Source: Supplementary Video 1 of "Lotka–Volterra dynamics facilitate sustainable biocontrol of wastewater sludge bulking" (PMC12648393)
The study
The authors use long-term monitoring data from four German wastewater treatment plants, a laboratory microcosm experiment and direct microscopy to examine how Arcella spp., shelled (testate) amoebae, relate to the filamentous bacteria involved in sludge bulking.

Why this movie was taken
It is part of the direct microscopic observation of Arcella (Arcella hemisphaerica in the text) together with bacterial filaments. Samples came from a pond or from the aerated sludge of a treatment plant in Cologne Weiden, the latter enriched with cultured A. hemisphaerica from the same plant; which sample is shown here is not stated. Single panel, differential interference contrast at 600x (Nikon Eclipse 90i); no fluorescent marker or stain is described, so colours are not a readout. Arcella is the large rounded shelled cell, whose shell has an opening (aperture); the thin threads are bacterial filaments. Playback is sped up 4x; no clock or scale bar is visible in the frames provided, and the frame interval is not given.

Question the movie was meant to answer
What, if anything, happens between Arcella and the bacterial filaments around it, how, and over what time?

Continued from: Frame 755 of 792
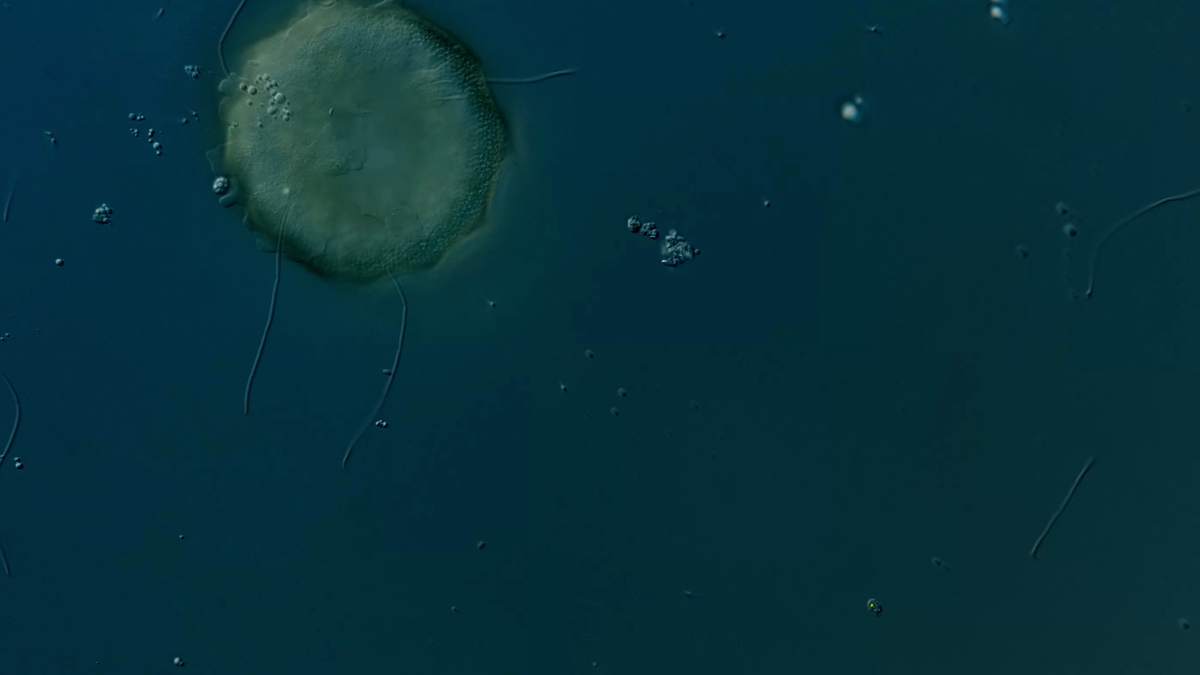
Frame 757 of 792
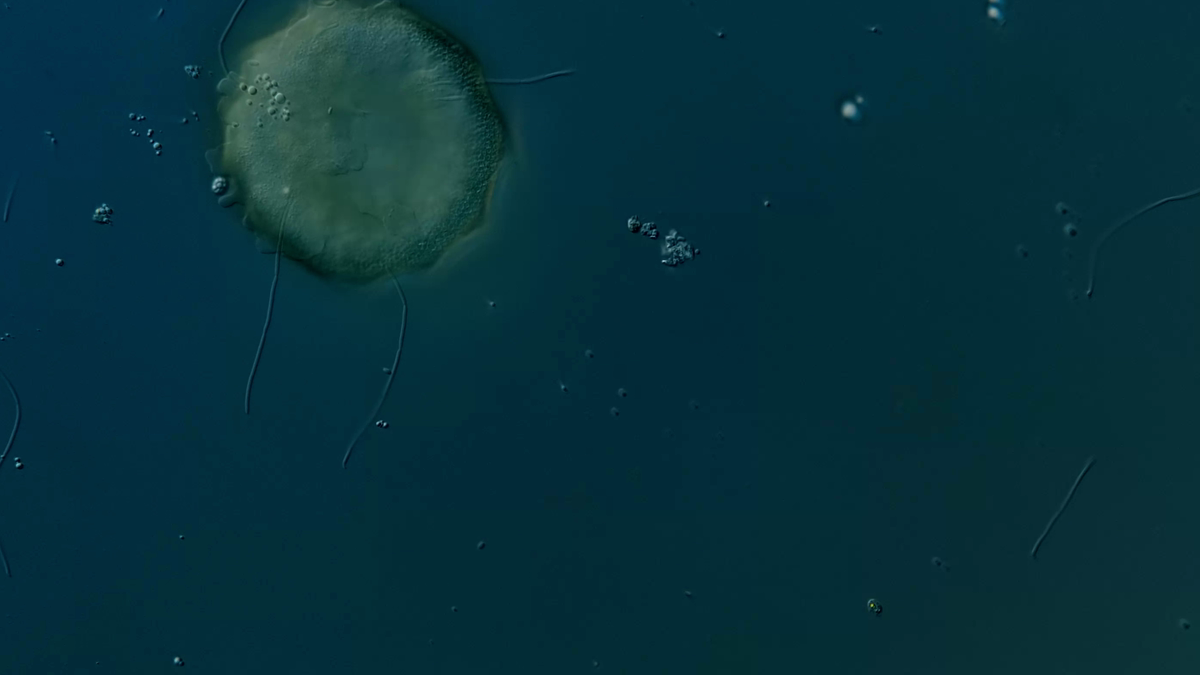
The Arcella cell does not visibly change its behaviour over these two frames. The shell creeps by no more than about a hundredth of its diameter, in line with its earlier slow crawl, and the rounded particle stays beside its rim. The free filament's beaded end beneath the shell and its outer end both hold their places within frame-to-frame flicker, so the weak traction I suggested there is neither supported nor ruled out. The other filaments at the margin keep their contacts without a clear slip, snap or new grip.

This tells us only that no abrupt release or capture happens in this brief interval; slow contraction of pseudopodia beneath the shell could continue without showing at this scale. Slight differences in the central cytoplasm are too small to read as vacuole activity, and engulfment remains unseen.

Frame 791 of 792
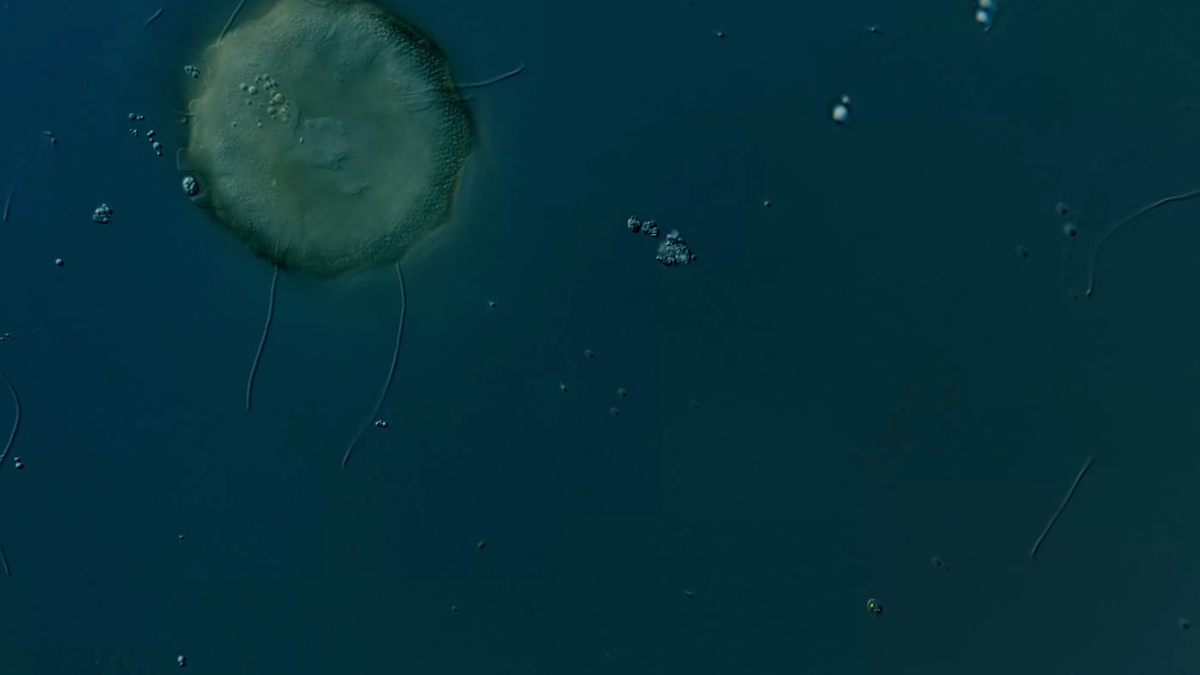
The Arcella cell ends the movie still crawling, by about an eighth of its diameter, while it pulls on one filament and loses some hold on another. The leading filament, now trailing behind the rim, has a free end that advances well beyond the shell's own shift, cutting its exposed length by roughly a quarter, and fine lines run inward from its base. Contracting pseudopodia probably reel it in, since it stays in focus while it shortens.

The long thread's base is bent along with the shell, then about midway straightens away from the direction of travel while its far end stays fixed, as expected of an elastic filament slipping from a grip.

The free filament's outer end hardly moves, but its hidden length fades back to the rim early, leaving only a small bead. Granules beneath the shell remain sharp, so the filament was probably lifted toward the aperture or covered by cytoplasm. The pale central body sharpens without visibly enclosing it. The movie supports repeated gripping, pulling and wrapping of filaments, but never shows a complete ingestion.

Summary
Arcella lives in a secreted shell and, in general, crawls and feeds with actin-driven pseudopodia pushed out through an aperture underneath. No clock is shown, so times are frame numbers. At frame 1 the cell sat near scattered filaments with none visibly held. By frame 53 blunt lobes probed past the rim, and from 53 onward a rear filament shortened faster than the shell moved, so reeling began early. By 205 a pseudopod had crept along a short filament and closed over its tip as a sleeve, which then retracted under the shell; by 285 a second sleeve had slid over almost all of the rear filament's end beneath the shell. From 205 to 433 further threads slid inward, while others were simply overrun or tilted out of focus. Grips also slipped or released (475, 511, 551). By 595 a third thread had been sheathed, and by 653 this process and another had withdrawn to pale central bodies and faded. From 727 to 791 the cell overran granules, reeled one filament in and probably lost hold of another. Throughout, the cell crawled at a fairly steady pace, covering about 2.4 shell diameters in all.

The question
The movie answers this partly. Arcella contacts several filaments at once, grips at least some, pulls some toward itself and wraps their trailing ends in cytoplasm, probably with contractile pseudopodia working beneath the shell. The best evidence is free ends moving inward faster than, or against, the shell's own movement (53–173, 205–245, 317, 389, 791), sleeves closing over filament ends (205, 285, 595) and a stretched granule tongue recoiling when released (433–551). Frames 595–653 are the closest to ingestion, but the final fading could be a focus change. A rounded body with a wavy line inside (317) may be a vacuole holding a folded filament, or only membrane folds. Closure into a vacuole, breakage and digestion are never clearly seen. Handling continues through most of the movie; wrapping one end takes a few tens of frames, but real durations cannot be given without the frame interval.

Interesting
1. The cell keeps a nearly straight course while handling filaments on several sides, so pseudopodia for locomotion and handling may work semi-independently. Held filaments might even add traction. I am confident of the path, but not of the cause. Tracking cells with and without filaments, while imaging labelled actin at the substrate, would test it.

2. Contacts seem to load and then slip, with a sudden swing (475), a process rounding up as its thread slackens (511), a recoil (551) and a straightening filament (791). Two threads that vanished abruptly (before 595 and 727) left a particle at a fixed tip, so they were probably attached to the substrate at one end and sprang upright when let go. Adhesion strength, filament stiffness and attachment may therefore limit capture. I am moderately sure. Imaging several focal planes quickly, myosin inhibition and filaments of differing stiffness would test it.

3. The shell passes over the granule cluster, which is still visible beneath it at 791, while a rounded particle travels with the rim (727–755). This could mean selective uptake, or merely that the granules stick to the substrate. My confidence is low. Offering loose and fixed beads alongside labelled filaments, then scoring uptake, would separate these.

